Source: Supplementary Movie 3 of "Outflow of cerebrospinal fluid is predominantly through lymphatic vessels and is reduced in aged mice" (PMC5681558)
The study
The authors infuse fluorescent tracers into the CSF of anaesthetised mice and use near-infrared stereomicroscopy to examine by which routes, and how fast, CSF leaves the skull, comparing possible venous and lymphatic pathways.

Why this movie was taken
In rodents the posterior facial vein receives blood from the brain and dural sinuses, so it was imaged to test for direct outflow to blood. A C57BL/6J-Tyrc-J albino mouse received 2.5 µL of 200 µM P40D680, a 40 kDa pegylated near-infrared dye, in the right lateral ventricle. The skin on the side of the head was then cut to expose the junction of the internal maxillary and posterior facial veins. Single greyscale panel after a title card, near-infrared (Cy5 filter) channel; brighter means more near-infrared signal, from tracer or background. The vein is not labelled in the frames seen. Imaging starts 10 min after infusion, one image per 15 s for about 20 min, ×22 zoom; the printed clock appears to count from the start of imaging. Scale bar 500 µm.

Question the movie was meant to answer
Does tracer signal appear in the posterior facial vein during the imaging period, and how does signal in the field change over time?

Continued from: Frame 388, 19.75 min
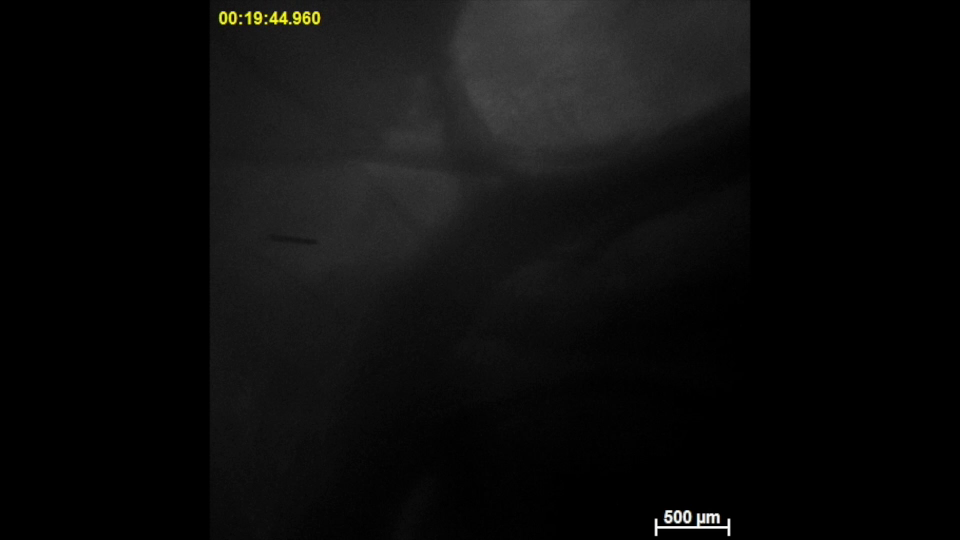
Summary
Cerebrospinal fluid must leave the skull about as fast as it is made, either directly into dural venous blood or through lymphatics that reach the blood later. The posterior facial vein collects blood from the brain and sinuses, mixed with facial blood, so direct outflow should carry P40D680 into it, heavily diluted, and dye retained in plasma should then accumulate.

The title card occupies the movie until the clock starts, 10 min after infusion. The probable vein is then a dark, curved vessel with darker branches or folds, between brighter tissues. By clock 7:30 and 13:45 (about 17.5 and 24 min after infusion) its lumen has become darker still, and at 19:45 (nearly 30 min) it shows no convincing gain. No stream enters at the junction and no lymphatic visibly fills. The rounded tissue loses about half its signal and the lumen more than half, mostly in the first 14 min. The authors attribute the falling background to P40D680 inside the skull; bleaching may contribute. Two brief field-wide dips, near 11:30 and 14:00, are not tracer movement. There was no tracer-free baseline.

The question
No clear tracer signal builds up in the probable posterior facial vein between about 10 and 30 min after infusion. The first tissue image (clock 0:00) and those at 7:30, 13:45 and 19:45 show a dark lumen throughout. Signal in the surrounding tissue falls, as expected if the light comes partly from dye in the CSF behind it. After 14:00 the limb beyond the vein's curve lightens slightly, but the limb beside the rounded tissue and the side branches do not, so blur or scattered light is likelier than dye in blood.

The movie answers clearly whether obvious signal appears, but only partly whether direct outflow occurs. It argues against large, rapid transfer to blood. Small diluted input, transfer before imaging, or brief pulses between images remain possible. The lymphatic route is not shown here, but companion movies with the same dose show neck lymphatics and mandibular nodes filling from about 12 min after infusion and leg vessels only by about 30 min, an order that suits lymph first and blood later.

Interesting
The rounded tissue is bright from the first image and halves by the end. It may be a window through which dye in the skull shines, perhaps with some autofluorescence from gland or muscle; its identity is uncertain. In the companion leg movie, tissue also loses about a fifth of its signal over some 10 min before dye arrives, so bleaching or lamp drift may account for part of the fall here. The same view in an uninfused mouse, and intermittent illumination, would separate these.

The exposed tissue drifts slowly: the vein's borders, the rounded tissue and a small dark fibre lying on the tissue move roughly 270–320 µm in a similar direction from the first image to the end, about half of it in the first 4 min. I am confident of the movement but not its cause, which could be settling, drying, swelling or muscle relaxation. Hydrating and stabilising the tissue while recording breathing and focal depth would test this.

Fine dark lines cross the tissue outside the vein's curve and do not visibly brighten. They may be small vessels or fascial folds; confidence is low. An intravenous dye given after imaging would identify perfused vessels and test the detection limit in the vein, and a lymphatic endothelial reporter would locate lymphatics.

